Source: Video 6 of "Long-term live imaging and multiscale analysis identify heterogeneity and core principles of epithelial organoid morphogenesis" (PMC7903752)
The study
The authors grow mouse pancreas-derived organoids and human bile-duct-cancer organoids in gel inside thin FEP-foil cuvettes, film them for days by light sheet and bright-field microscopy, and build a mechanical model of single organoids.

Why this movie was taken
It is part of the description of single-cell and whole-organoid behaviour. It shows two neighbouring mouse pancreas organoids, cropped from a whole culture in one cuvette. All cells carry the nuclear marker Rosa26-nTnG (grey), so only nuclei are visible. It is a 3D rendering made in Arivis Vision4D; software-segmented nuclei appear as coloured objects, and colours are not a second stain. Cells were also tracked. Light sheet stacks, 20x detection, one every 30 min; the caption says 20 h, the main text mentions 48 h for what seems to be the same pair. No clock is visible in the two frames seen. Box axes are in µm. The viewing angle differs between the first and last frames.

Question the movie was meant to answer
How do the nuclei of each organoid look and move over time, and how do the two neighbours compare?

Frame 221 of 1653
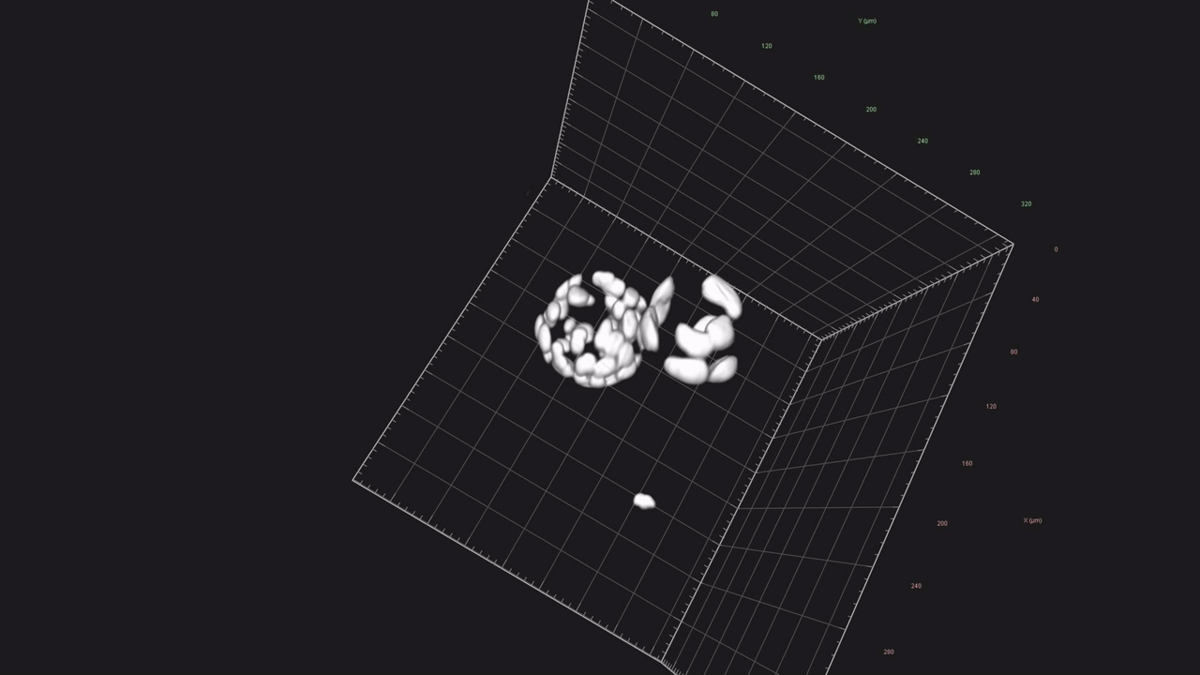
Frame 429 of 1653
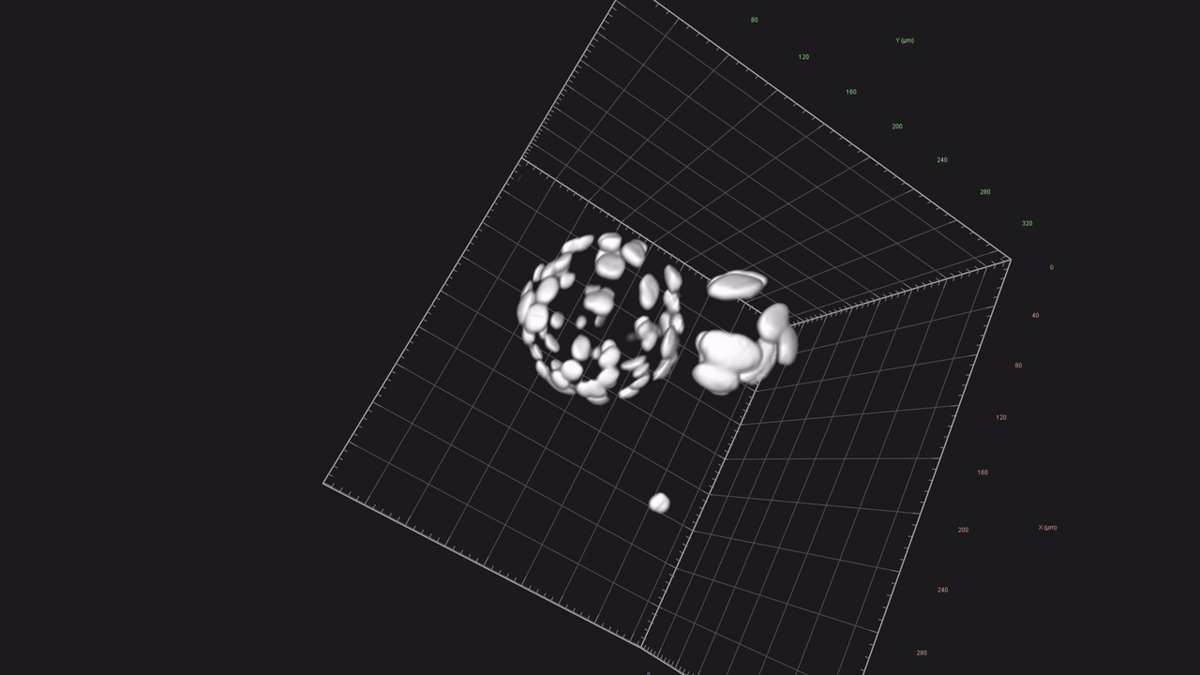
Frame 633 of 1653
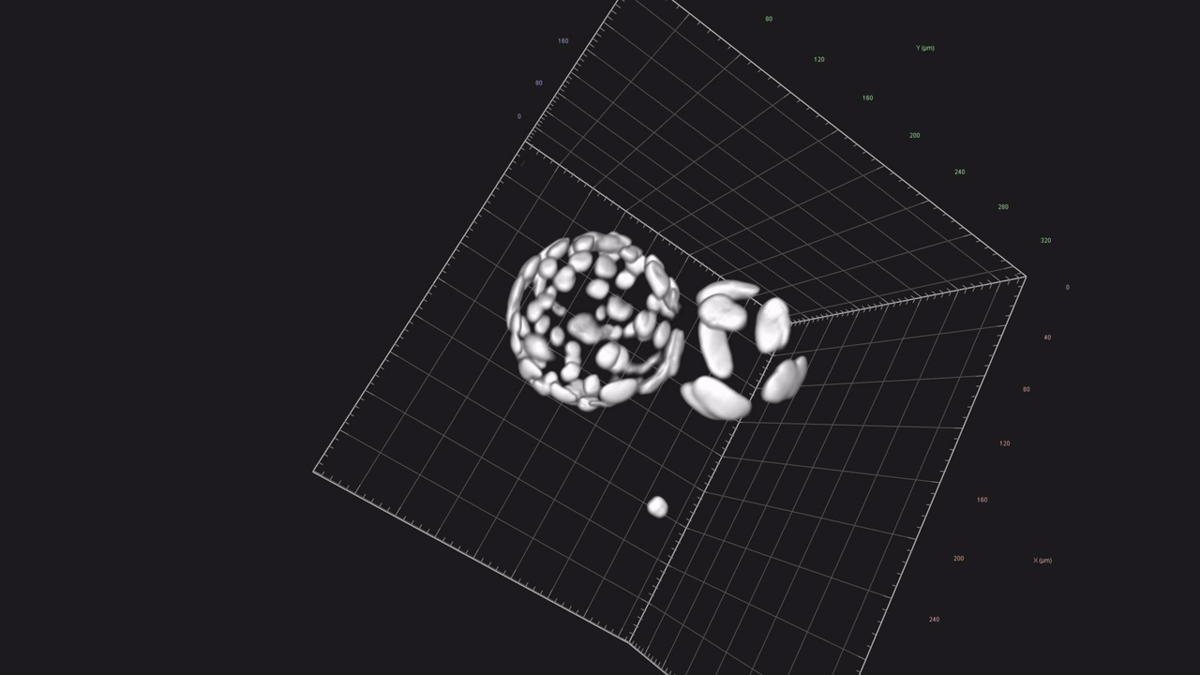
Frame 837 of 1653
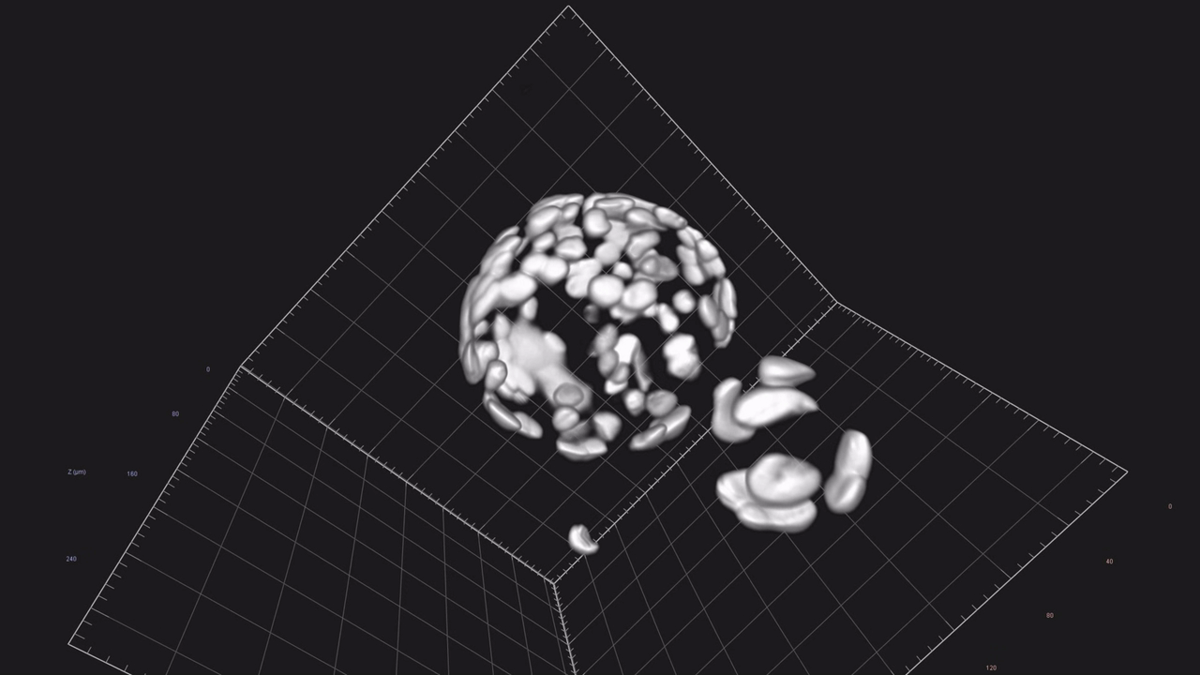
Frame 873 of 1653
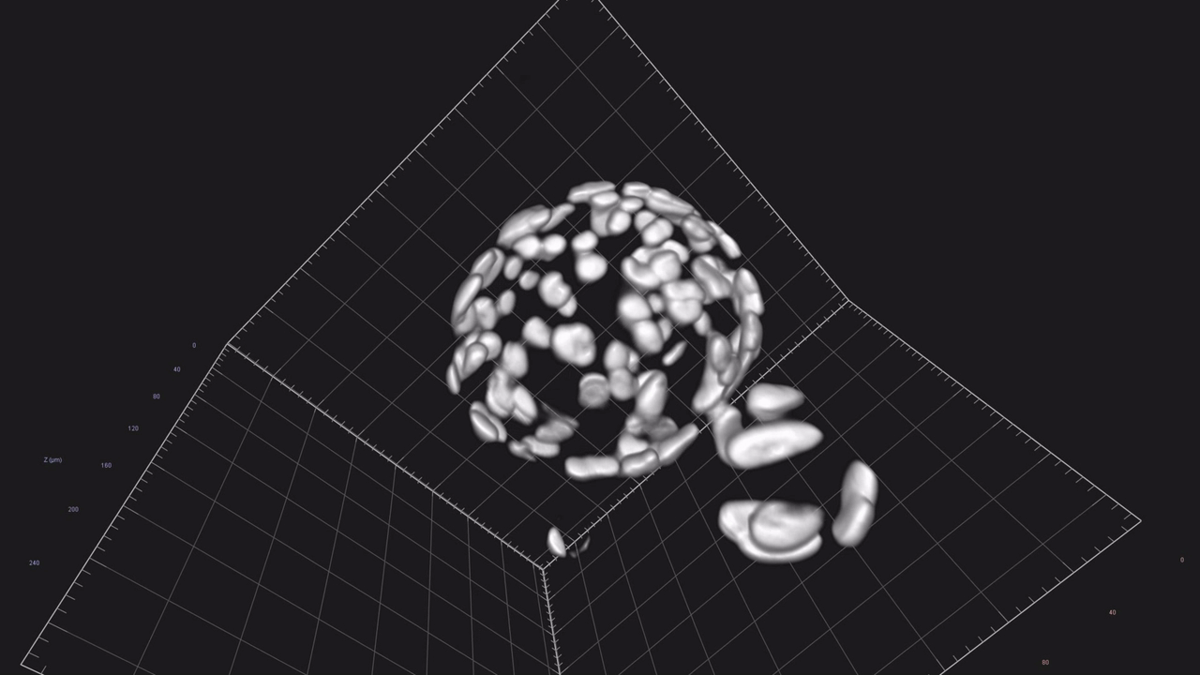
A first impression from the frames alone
One abrupt deflation followed by slow refilling past the former size, in one organoid only. Seen: the shell of nuclei narrows by about a quarter in one stack step (roughly 138 to 105 µm), nuclei crowd together, and the shell needs about six hours to regain its width. The neighbour in the same gel does not shrink, which argues against a scale or gel-wide disturbance. Established: fluid-filled epithelial spheres can release pressure through leaks and reseal. Inference: a brief opening of the stretched wall, elastic recoil, then resealing and renewed secretion. The opening itself is below the time resolution, and lumen and wall are unlabelled.

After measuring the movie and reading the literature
Organoid suddenly deflates, then refills
One of two neighbouring hollow balls of pancreas cells lost about half its estimated enclosed volume between two consecutive images and refilled over roughly six hours before outgrowing its old size, a behaviour the paper already describes as 'size oscillation'.

What is not testable comes first. The movie shows nuclei only, one stack at a time, with no lumen dye, membrane label or raw data. It can show that an organoid shrank, but not why.

What is seen is clear. The larger of two neighbouring pancreas organoids inflates and then, in one of 45 steps analysed, shrinks. With the virtual camera still, its diameter falls by 22%; for a sphere that is about half the volume. The nuclei crowd together in a shell that still looks closed. A second segmentation of the same stacks, from another angle, gives 21.7%. Refilling takes about 13 stacks, around six and a half hours if stacks are 30 minutes apart, and the organoid then outgrows its old size. The box and an isolated debris spot stay in place and the neighbour does not shrink. Artefact is unlikely, and the first reader's observation stands for this one event.

The proposed cause, a leak followed by recoil, resealing and secretion, is the best explanation but is inferred. Experimentally opening tight junctions collapses pancreatic organoid lumina (PMC12807866), so a leak would suffice. Active contraction with fluid loss is not excluded.

The behaviour is ordinary here. The source paper names it size oscillation, counts 7, 3 and 2 events in three organoids in Fig. 4, counts up to six collapses per organoid among 100 organoids in Fig. 6, shows examples in Fig. 1 and Fig. S8, and builds a rupture model in Fig. 5. In Video 1, all four candidate drops that I viewed, out of six flagged, were real, in three organoids. Only this pair's event goes unmentioned, because Video 6 was used for rotation and nuclear size.

One detail remains. In the collapse step the neighbour shifts about 11 pixels towards the deflating organoid, more than in any other step measured, although the caption says the two do not interact. I tested whether this is a general effect of the gel. It did not repeat: around four Video 1 collapses the surroundings stayed still (0 of 4), while the same measurement picked up the collapsing edges. Depth differences in that projection could hide a shift, but the result counts against gel recoil. Direct contact between this pair is possible and untested. The neighbour also widens by about 10% in projection during the refill, with no cause shown. I keep the shift as a single, unexplained footnote to a known phenomenon.

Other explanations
(1) Active contraction with fluid leaving across or between cells: about 15%, untested; also fits fast concentric shrinkage. (2) Render, scale, clipping or missing-stack artefact: about 2%; against: regular stack change, fixed box, unshrunk neighbour, debris in place, same drop in the second segmentation and view, gradual refill. Raw stacks were not available. (3) Gel-wide or stage disturbance: about 2%; against: debris in place, neighbour not shrunk. For: the neighbour does shift by about 11 px, but towards the other organoid while the debris stays. (4) Emptying into the neighbour: about 1%; the neighbour gains only 2.6% (grey) or -0.9% (coloured) in diameter at that step, although it widens by about 10% over the refill.

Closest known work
PMC7903752 (source; opened): same organism, marker, behaviour and proposed mechanism, with many events counted; left over is only this unmentioned instance and the neighbour's single shift. PMC12807866 (opened), nearest outside the source: claudin-binding toxin makes pancreatic spheres leaky to dextran, lumen area then drops sharply (n = 12), and capsaicin does likewise; induced, not spontaneous, and no neighbour effect in the passages read. Ruiz-Herrero et al. 2017, hydraulically gated oscillations: cited by the source, not opened. PMC8419000 (inflation-collapse, intestinal organoids): attempted, unavailable. PMC8664257 (Hydra inflation/deflation): abstract only.

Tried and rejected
Results against my earlier reading: gel recoil as a general effect was tested in Video 1. Around 4 collapses the surrounding patches moved by -0.08, +0.02, -0.04 and +0.07 px radially, within the range of 16 other steps, while the same method saw the collapsing edge move -3.3 to -4.5 px. Limits: that movie is a projection, and patches may lie at other depths. I therefore withdraw 'passive recoil of gel, about 80%'. Outside the event the neighbour's steps do not follow the large organoid's growth (r = 0.05, n = 44). The neighbour is not strictly unchanged (it widens about 10% during refill). Also rejected: camera change, spliced frames, stage shift, shrinking neighbour. Grey separation of the two outlines jumped between frames 337 and 349, so neighbour values are used from 349 on. Literature searches on neighbour shifts found nothing close, weak evidence.

